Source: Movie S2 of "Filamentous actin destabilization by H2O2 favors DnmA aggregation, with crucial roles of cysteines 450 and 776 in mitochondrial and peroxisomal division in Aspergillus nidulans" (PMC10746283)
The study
DnmA and its putative mitochondrial receptor FisA belong to the mitochondrial division machinery. The authors use genetics and live microscopy to ask how hydrogen peroxide (H2O2) affects where DnmA is in the cell, and what conserved cysteines in DnmA do.

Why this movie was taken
It follows DnmA and mitochondria over time in a hypha lacking FisA and exposed to H2O2. The strain is probably CVG24 (fisA deleted, DnmA tagged with GFP), as in the matching figure, where mycelia grown for 22 h were given 5 mM H2O2 for 20 min, which was then removed before Airyscan imaging; these details are not restated for the movie. Green: DnmA::GFP. Red: mitochondrial matrix (mCherry). Single panel, 22 frames; the printed clock runs from 00:00 to 07:05, most likely minutes:seconds, so about 20 s per frame. Scale bar 5 µm.

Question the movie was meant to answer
Without FisA and after H2O2, how is DnmA distributed, does it move, where is it relative to the mitochondria, and does mitochondrial shape change?

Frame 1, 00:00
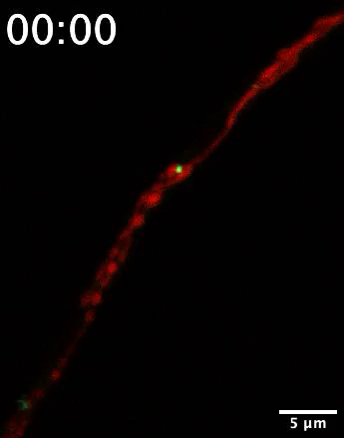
This is a single fungal hypha, with its mitochondria strung along its length and reported by matrix mCherry. Mitochondrial shape reflects a balance between fusion and division. In other fungi and animals, DnmA's relatives (Dnm1, Drp1) are GTPases that move from the cytosol onto the outer membrane, assemble into collars and constrict the tubule using GTP hydrolysis. FisA would be the membrane anchor that helps recruit DnmA, and it is missing here. The movie therefore asks whether DnmA can still gather on mitochondria after peroxide, and whether it can reshape them.

DnmA is strongly concentrated in one compact focus, with a weaker patch near the lower end of the hypha and a faint spot where a thick mitochondrial segment narrows into a tubule. The bright focus overlaps a swollen segment rather than the thin stretch beside it, so it does not mark an obvious constriction. Overlap in one optical plane also cannot show membrane binding, and the focus could be an inactive cluster.

The mitochondria are mixed: a long tubule with swellings in one half, and bead-like units in the other. The beads suggest constriction or partial fragmentation, but faint matrix signal between many of them means division may be incomplete. Without an earlier frame, I cannot say that peroxide caused this shape.

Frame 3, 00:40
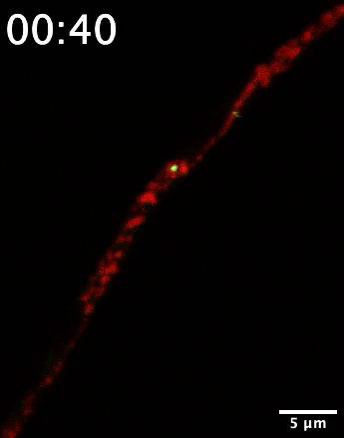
DnmA now shows two behaviours. Its large focus stays with the same swollen mitochondrion, shifting only about 0.4 µm in 40 s, which suggests a stable cluster that is tethered or trapped there. By 00:40 the matrix partly encircles this focus, so DnmA could sit in a hollow or fold of the organelle, though it could also lie above or below it. If it is membrane-bound, FisA is not strictly needed for that association.

Weaker DnmA spots are more mobile. One beside the upper tubule appears about 3 µm further along after 40 s; if it is a single particle, it passed along the tubule without visibly cutting it. The patch near the lower end became compact at 00:20, then was lost from view.

Beading spreads up the hypha rather than deepening everywhere. The thick upper segment breaks into lumps and the thin tubule next to the large focus becomes faint and punctate, while in the lower hypha the beads already sit closer with more matrix between them. No bright DnmA marks these beads, so this may be pearling with little DnmA, but changing focus could exaggerate it; division is not established.

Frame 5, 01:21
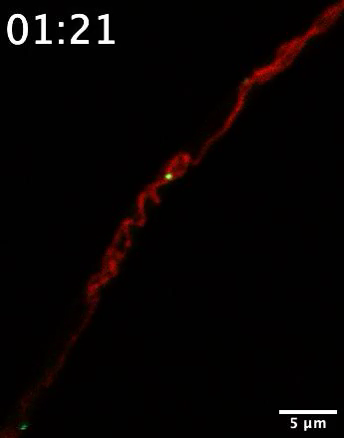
The mitochondria have gone back from beads to tubules within about 40 s. By 01:00 neighbouring beads were joining up, and by 01:21 most form smooth, winding tubules, including the thin stretch above the large DnmA focus. Recovery this fast along the whole visible hypha fits pearling, in which matrix pools in swellings of a membrane that stays continuous, better than many separate fusions. Other work agrees: hyphae of this fungus lacking FisA bead transiently after peroxide and regain filaments, and an outer-membrane marker in the DnmA-less mutant showed the beads still connected (PMC9410301). That weakens my earlier suggestion of partial fragmentation, although a focus shift may have sharpened the contrast and some fusion is possible.

DnmA does not multiply or spread as this happens. Its large cluster stayed put until 01:00, then moved about 0.9 µm to where a ring-like mitochondrion, either a loop or a hollow swelling, meets a tubule. That is a plausible division site, but no cut is visible. The cluster's continued contact as the organelle reshapes favours attachment over chance overlap. Weaker DnmA spots remain mobile: one, if the same particle, moved about 3 µm along the upper tubule, leaving it intact, and another is back in view near the lower end.

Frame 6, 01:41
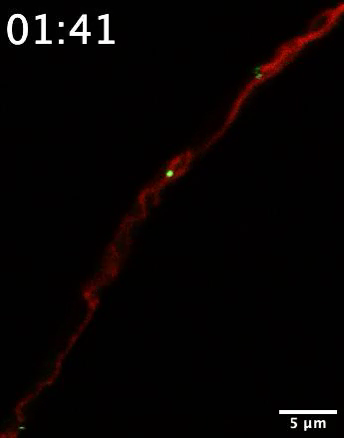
The mitochondria stay tubular, so the recovery from beading has lasted at least another 20 s without visible division. The lower stretch now reads as one thin, wavy thread, whereas the winding tubules in the middle have dimmed and blurred, more likely by leaving the focal plane than by losing matrix.

DnmA's large cluster has moved only about 0.3 µm and still sits at the edge of the ring-like mitochondrion, where the tubule joins. It has now held this plausible division site for 20 s without an evident cut, which fits a stable, perhaps inactive assembly, although division can take longer.

A weaker DnmA signal, if it is the same particle, has moved about 1.3 µm up the tubule to the shoulder where it widens, and now looks double. That could be two particles, or one moving during the scan. The small DnmA spot near the lower end, by contrast, is within about 0.2 µm of where it was at 01:21, in a gap between the thread's end and the next mitochondrion. So a small DnmA particle can also linger; whether it made that gap cannot be told.

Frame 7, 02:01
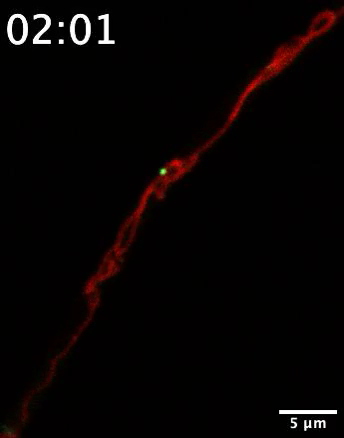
The mitochondria remain an elongated, looped network 20 s later, with no clear new division. In the middle of the hypha, matrix mCherry again resolves into strands that separate and rejoin around open spaces, and another loop shows at the upper end. The return of this detail supports my reading that the earlier dimming was a focus change. The loops could be truly branched, as when fusion outpaces division, or folded tubules crossing in projection.

DnmA's large cluster has moved about 0.6 µm, from the tubule junction to the outer flank of the ring-like mitochondrion, while the tubule below stays joined to the ring. This weakens the idea that it was dividing that junction. The ring's wall looks open beside the cluster, but a cut cannot be told from a strand leaving the focal plane.

DnmA's smaller spots are transient: the pair at the upper shoulder has nearly vanished, and only a diffuse patch remains near the lower end. They may have dispersed or left the plane.

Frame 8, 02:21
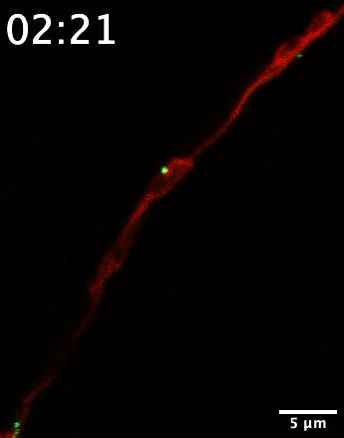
The mitochondria keep their tubular form for another 20 s, but the mesh of strands in the middle of the hypha now reads as one blurred band. The matrix there dims and blurs together, so this is probably a focus shift or strands folding together rather than fusion. Lower down, the thin thread fades over about 2 µm with no DnmA at the gap, so I would not call it division.

DnmA's large cluster has moved only about 0.15 µm, while the mitochondrion beside it changes from a small ring with a side projection into a longer, hollow oval. Staying put through that change again favours tethering. The brighter rim ends at the cluster and the flank below it is faint, so a cut strand remains possible, but the opposite side stays continuous.

Smaller DnmA spots have reappeared, one just outside the upper tubule and a stacked, striped group near the lower end. The stripes probably reflect particles moving during the scan, and such brief appearances fit a mobile DnmA pool.

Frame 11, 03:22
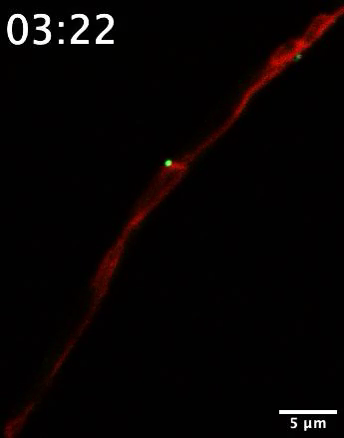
The mitochondria stay connected and keep remodelling, and DnmA shows no sign of cutting them. The lower thread, which seemed to have a gap, is continuous again by 02:42, so its fading was most likely a focus effect. Further up, matrix outlines a round space just under 1 µm wide at 02:42 and 03:02, then narrows into a slim spindle by 03:22. The mitochondrion may have looped around a vacuole or other organelle. No DnmA focus accompanies the change.

DnmA's large cluster creeps about 0.7 µm over the minute, in small steps, while the hollow oval stretches into a long wedge. It stays at the tip of the same short, bright piece of matrix, which strengthens the case for tethering to that part of the organelle, though not for constriction.

DnmA's lower spots are gone by 02:42. The upper spot, if one particle, moves about 1.4 µm down the tubule and back, so part of the mobile pool lingers near mitochondria longer than I suggested.

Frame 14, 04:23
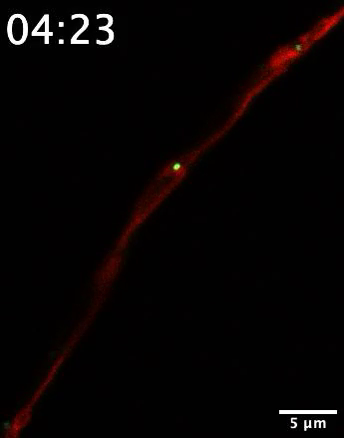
DnmA's large cluster stays associated with the same mitochondrion but shifts relative to it. It moves about 0.75 µm by 03:42, to the apex where the upper tubule meets the hollow oval, then stays within about 0.2 µm through 04:23. It could have slid along the membrane, or the organelle could have reshaped around it. This weakens my idea of a fixed tether to one piece of matrix, but still fits a lasting, mobile attachment.

At 03:42 matrix mCherry resolves two strands enclosing a long opening, with both flanks joined at the apex, so the suspected cut flank was more likely out of focus. The junction shows no clear division despite renewed DnmA contact. The lower spindle also briefly resolves into separate strands; later blurring of both is probably focal drift.

DnmA's weaker upper spot, if one particle, crosses to the other side of its mitochondrion by 03:42 and lingers there. A faint spot is visible again beside the lower end at 04:23.

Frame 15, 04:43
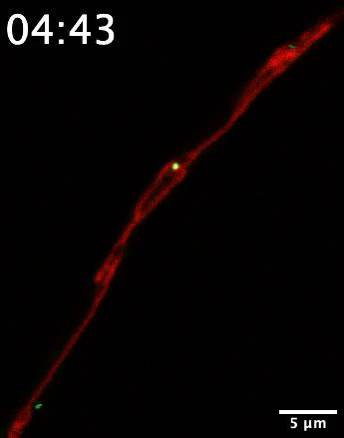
The mitochondria keep their looped, tubular form, and DnmA's large cluster still holds its place without an evident cut. Matrix mCherry sharpens along most of the hypha, though the far upper end has dropped out of focus, so the blur at 04:23 was mostly focal drift. The long oval is again two thin arms around a dark space, joined at the lower end. This supports a loop or paired tubules over a matrix-filled swelling. The cluster moves only about 0.1 µm and sits where one arm meets the upper tubule. It has been near this junction for about a minute, while matrix bridges it at full strength. That fits a stable attachment without FisA, though not productive constriction.

Further down, one strand of the spindle ends in a blunt stub beside the continuing thread, with no DnmA there. It may be a branch tip or a strand leaving the plane.

DnmA's small spots remain mobile. The lower one, if the same particle, has moved about 3.2 µm and crossed to the mitochondrion's other side, while the upper one shifts about 0.5 µm. Both look streaked, probably from motion during the scan.

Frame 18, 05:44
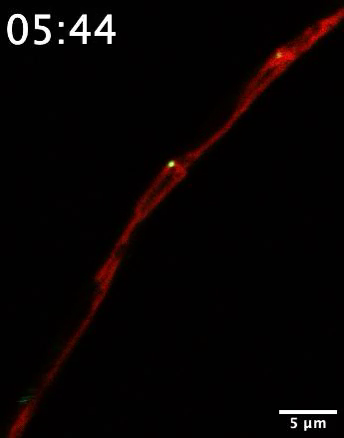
The mitochondria are stable in the middle of the hypha but still remodelling above it. For a full minute, matrix mCherry shows the same paired arms around a long opening and the same blunt stub further down. In the thick segment at the far end of the upper tubule, a second slit-like opening becomes clear by 05:03 and persists, so that segment too now reads as two strands side by side. No bright DnmA sits in the slit. The strands may have parted around another organelle, or tilted into view. The stub's persistence makes a real tip or sharp fold likelier than a strand briefly leaving the plane.

DnmA's large cluster dims to about half at 05:03 while the adjacent membrane outline stays sharp, so the cluster probably shifted slightly in depth rather than disassembling. By 05:24 it is brighter again and has moved about 0.5 µm from the tubule junction onto the outer shoulder of one arm, where it stays. The junction remains bridged by matrix as the cluster leaves, which weakens a constriction role and fits a mobile, lasting attachment.

DnmA's small spots keep moving. The lower one, if the same particle, crosses the mitochondrion as a streak at 05:24 and is faint on the far side by 05:44. The upper one moves about 1.4 µm in the last 20 s, and now overlaps matrix.

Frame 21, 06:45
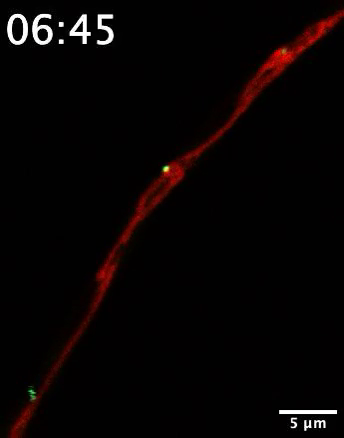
DnmA's large cluster keeps its place at the end of the looped mitochondrion, but it wanders there instead of building a constriction. It moves about 0.3 µm toward the tubule junction by 06:04, returns by 06:24, then slips about 0.5 µm further out along the shoulder, where it now protrudes past the matrix edge. That fits an assembly on or against the organelle's outer face. Matrix at the junction is dimmer than a minute ago, about 60 to 70% as bright as the mitochondrion on either side, but it stays bridged and does not change in step with the cluster's approach and retreat. I see no completed cut.

The loop's opening closes from its upper end. Its dark centre there grows shallower from 06:04, and by 06:45 matrix fills that end. The gradual course suggests the arms coming together or swelling locally, though slow tilt could look similar. The stub below has shrunk to a small knob, while the slit in the upper segment persists.

DnmA's minor pools differ. The upper spot, briefly double, stays within about 1 µm along matrix, while the lower one, if a single particle, travels about 3.5 µm and then back about 2.6 µm. Such reversals suit carried or freely diffusing particles better than a docked division complex.

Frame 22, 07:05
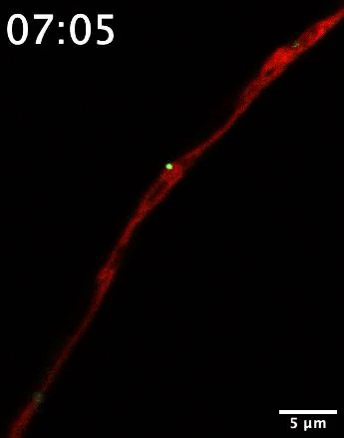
The hypha ends the movie with its mitochondria still elongated and looped, and DnmA still gathered mainly in one cluster that is not visibly cutting anything. The large cluster moves back about 0.3 µm toward the tubule junction and sits almost wholly outside the matrix, at the organelle's edge. This fits an outer-surface attachment, though a cluster docked on a neighbouring structure would look similar. The loop's upper end has filled further, so the arms have probably drawn together there, although tilt remains possible. The neck to the upper tubule is now about half as bright as the mitochondrion on either side; it is still bridged, and the cluster lies beside it, not around it.

DnmA's upper spot, if one particle, moves about 1.2 µm along the mitochondrion and dims. The lower one shifts only about 0.6 µm onto the thread and becomes a faint round patch, probably slower and out of focus.

Over seven minutes, DnmA remains clustered and mobile near mitochondria without FisA, but no division is established. In the paper's Movie S1, another hypha carries 50 to 60 clear DnmA foci, nearly all by mitochondria, against two or three here. The lack of foci probably reflects the missing FisA, but unmatched treatment and imaging prevent me from excluding peroxide.

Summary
Mitochondrial shape reflects fusion balanced by division. DnmA's relatives divide mitochondria by assembling on the outer membrane and constricting it; FisA, the putative receptor, is absent here. At 00:00 the mitochondria are partly beaded, with DnmA in one bright cluster and a few weak spots. Beading spreads to the upper tubule by 00:40, then most of the chain returns to smooth tubules by 01:21, without DnmA marking the beads. This fits reversible pearling of a continuous membrane better than division followed by many fusions.

From then on the mitochondria stay elongated. They fold or branch into loops: paired arms around an opening in mid-hypha (clear from 03:42, closing from its upper end after 06:04) and a second slit in the upper segment (05:03 to 07:05). DnmA's cluster lasts all seven minutes, shifting in steps of under 1 µm along this reshaping region and ending about 0.9 µm from its start. It visits junctions (01:21 to 01:41, 03:42 to 04:43) that show no confirmed cut; the second dims only after the cluster has moved off, and stays bridged. DnmA's weaker spots appear, fade and move up to about 3.5 µm between frames, if they are single particles.

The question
The movie answers this partly. Without FisA, DnmA is mostly in one persistent cluster plus a few weak spots (00:00, 01:41, 04:43, 07:05). In the paper's Movie S1, a hypha carries 50 to 60 clear foci, nearly all by mitochondria. The contrast is large and probably reflects FisA loss, but that movie's caption gives neither strain nor treatment, and faint foci here could be hidden by display scaling. DnmA does move: the cluster wanders locally, while the weak spots travel further. The cluster overlaps mitochondrial matrix at 00:00 and lies at its edge at 03:22 and 07:05; the weak spots lie on mitochondria or mostly within about half a micrometre (04:43, 06:45), so some may be cytosolic. Adjacency does not prove membrane binding. Mitochondria change from beaded to tubular (00:40 to 01:21), then remodel without clear division, as expected if peroxide-induced division needs FisA (PMC7232558). One hypha without pre-treatment frames cannot itself show what peroxide caused.

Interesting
1. Beading reverses within about 40 s. In hyphae of this fungus lacking FisA, peroxide is known to cause transient constrictions that resolve into filaments; in the DnmA-less mutant a calcium chelator blocks them (PMC9410301). The same response is the likeliest explanation here. Imaging light can also bead mitochondria in fibroblasts (PMC11853634), but there it reverses once illumination stops, whereas here imaging continued. I am fairly confident of the reversal, less of its cause, since focus changes contribute. Fast z-stacks with an outer-membrane marker and a calcium reporter, plus an untreated FisA-less hypha, would test this.

2. One DnmA cluster stays with a reshaping mitochondrial region without cutting it, while other foci are few. Without its receptor, DnmA may collect into an inactive assembly, or dock on a neighbouring peroxisome, since it also takes part in peroxisome division (PMC7232558). Its persistence is clear; its identity is a guess. Peroxisome and outer-membrane markers, photobleaching to measure exchange, and a GTPase mutant would test this, with FisA-containing and untreated controls.

3. Paired mitochondrial strands enclose openings in two places for minutes after beading ends. Peroxide leaves branch points and donut-like outer-membrane structures in division mutants of this fungus after constrictions resolve (PMC9410301), so these may be such remodelling, or mitochondria wrapping a vacuole or nucleus. I am fairly confident of the openings but not of their cause. Vacuole, nuclear and outer-membrane markers with three-dimensional imaging would distinguish these.

